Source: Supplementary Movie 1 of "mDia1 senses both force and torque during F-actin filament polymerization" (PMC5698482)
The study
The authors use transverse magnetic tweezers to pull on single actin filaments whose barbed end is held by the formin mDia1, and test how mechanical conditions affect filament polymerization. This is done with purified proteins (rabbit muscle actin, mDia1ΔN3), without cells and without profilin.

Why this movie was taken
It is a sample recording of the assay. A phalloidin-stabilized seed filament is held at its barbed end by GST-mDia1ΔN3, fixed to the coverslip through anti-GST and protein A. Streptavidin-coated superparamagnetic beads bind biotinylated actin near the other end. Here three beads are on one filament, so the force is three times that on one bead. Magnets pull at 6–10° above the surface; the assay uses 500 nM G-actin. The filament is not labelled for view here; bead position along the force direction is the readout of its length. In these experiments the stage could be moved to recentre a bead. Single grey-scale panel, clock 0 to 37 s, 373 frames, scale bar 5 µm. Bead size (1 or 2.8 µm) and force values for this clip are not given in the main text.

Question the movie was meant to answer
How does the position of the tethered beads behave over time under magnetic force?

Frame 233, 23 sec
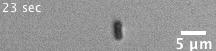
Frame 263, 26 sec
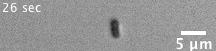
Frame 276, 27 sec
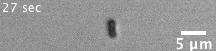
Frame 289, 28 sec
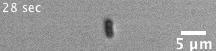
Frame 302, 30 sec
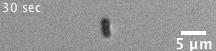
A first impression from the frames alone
Forward step, sideways return, one-degree tilt and lasting speed-up coincide near 26 s, as if one of two load-sharing attachments had let go. Frames and measurements in the notes: near 25.9 s the beads step forward about 0.15 µm, move back sideways about 0.3 µm and tilt by about one degree for good. The creep rises from about 0.18 to 0.45 µm/s and stays there for over 8 s. Established: supply from the G-actin pool and the distance to the magnets should not change so abruptly. Inference: loss of a second filament, formin or side contact sharing the load would let the beads step and swing behind the remaining anchor, change the torque on the chain and raise the force on one link. Either FH2 elongation or anchor sliding could then speed up. A magnet shift or a switch in formin gating is also possible.

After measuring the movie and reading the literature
Speed-up at 26 s matches experimenters' force increase
The beads do speed up about 2.5-fold and tilt by about one degree near 26 seconds, but the paper's own supplement plots this recording as one filament at about 2.7 and then 6 piconewtons, so a force increase by the experimenters explains it better than a hidden second attachment letting go.

In this assay a formin fixed to glass holds the growing end of an actin filament while magnets pull beads attached near the other end. The beads creep forward as the filament grows. The first reader saw the creep accelerate near 26 s, with a forward step, a sideways return and a lasting tilt, and proposed that one of two load-sharing attachments had broken.

The limits come first. This is one event in one movie, without a magnet log, a fixed marker or a tether count, so the cause rests on the published record and not on a direct test.

Two of the four parts are firm. The creep rises from 0.177 to 0.445 µm/s at about frame 258, and the chain turns from 4.98° to 6.34° at frame 260. The forward step depends on the fitting window. The sideways return is spread over several frames and ends an excursion that began about four seconds before the speed changed.

The paper supplies the cause of the speed-up. Supplementary Figure 5, captioned as corresponding to this movie, shows one filament at 2.7 pN growing at 206 nm/s and then at 6 pN growing at 462 nm/s, joined by a kink. The movie description omits the force change, which is why the clip alone looks like a spontaneous event. Of the two other movies, Movie 2 shows the same response to a labelled force rise (20 to 240 nm/s), with a small fitted step and sideways shift of its own. Movie 3, the slow biotin-formin tether, does not speed up, as the paper plots.

Some measurements agree only weakly or not at all. Sideways jitter falls after the event, as a stronger pull predicts, but Movie 2 shows only a slight fall at a labelled force rise, and jitter along the pull does not fall consistently. In the last 12 tethered frames the speed drops back to 0.175 µm/s while the tilt stays. The published curve is shorter than the movie and its fine wiggles did not align with my trace. None of these outweighs the labelled force change.

The tilt is seen but its cause is untested. Superparamagnetic beads align with the field, so a small turn of the field as the magnets moved is the simplest inference. A minor side contact letting go at the same time cannot be excluded, but nothing requires it.

Verdict: the speed-up and tilt are real, the load-sharing interpretation is not supported, and the main effect is already the paper's own result. Only a small tilt and sideways motion are unreported, and both are probably set-up effects.

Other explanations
1. Loss of one of two load-sharing attachments (first reader): about 3%. For: abruptness, possible step. Against: labelled force change in Supp. Fig. 5; the paper says multiple tethers are rare and each breakage gives a sudden position change, while the main effect here is a change of slope; Movie 2 shows a similar small step at a labelled force change. Untested: tether number in this clip.
2. Spontaneous switch in formin gating at constant force: about 1%. For: speed can vary at one force, as in the last 12 frames and between tethers in Fig. 3. Against: the force labels; it predicts no tilt.
3. Anchor or bead sliding, or loss of a side contact, as the cause of the lasting speed-up: about 1%. For: sideways wandering and slowing (0.12-0.15 µm/s) in frames 221-260. Against: the wandering began about 4 s earlier; the authors argue sliding should give large steps, which they did not see.
4. Stage movement or tracking artefact: below 1% for the speed-up, since it needs a sustained slope. Drift cannot be measured here; fixed beads in Movie 2 do not jump at its kink.

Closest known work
PMC5698482 (source paper, opened): the nearest paper; same recording, with the speed-up plotted as a 2.7 to 6 pN force change. What is left unreported is a 1.4° turn of the chain and a sideways return of about 0.23 µm, both plausibly set-up effects.
PMC5969902 (Cao et al. 2018, opened in passages): tension on formin-held filaments, mainly its effect on formin dissociation; cites the source paper and earlier work for tension-accelerated elongation. No bead chain.
PMC12895231 (Belau et al. 2026, opened in passages): superparamagnetic beads align with the field and turn with the magnets. Supports the tilt inference but concerns single beads, not chains.
PMC6056239 (search result only, not opened): simulations of formin gating.

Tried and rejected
Single-frame coincidence of all four changes: holds for speed and tilt only. Fine-structure alignment of the published curve with the movie: inconclusive. Jitter as a gauge of total force: agrees in direction here, but Movie 2 shows only a weak fall at a labelled force rise, so it is kept as weak support. Drift after breakage as a force gauge: drag and height uncontrolled. First tracker for Movie 2 failed and was replaced. Tilt control in Movies 2 and 3: impossible with single beads. Search for bead-chain tilt on magnet movement: only general magnetic-tweezers papers.

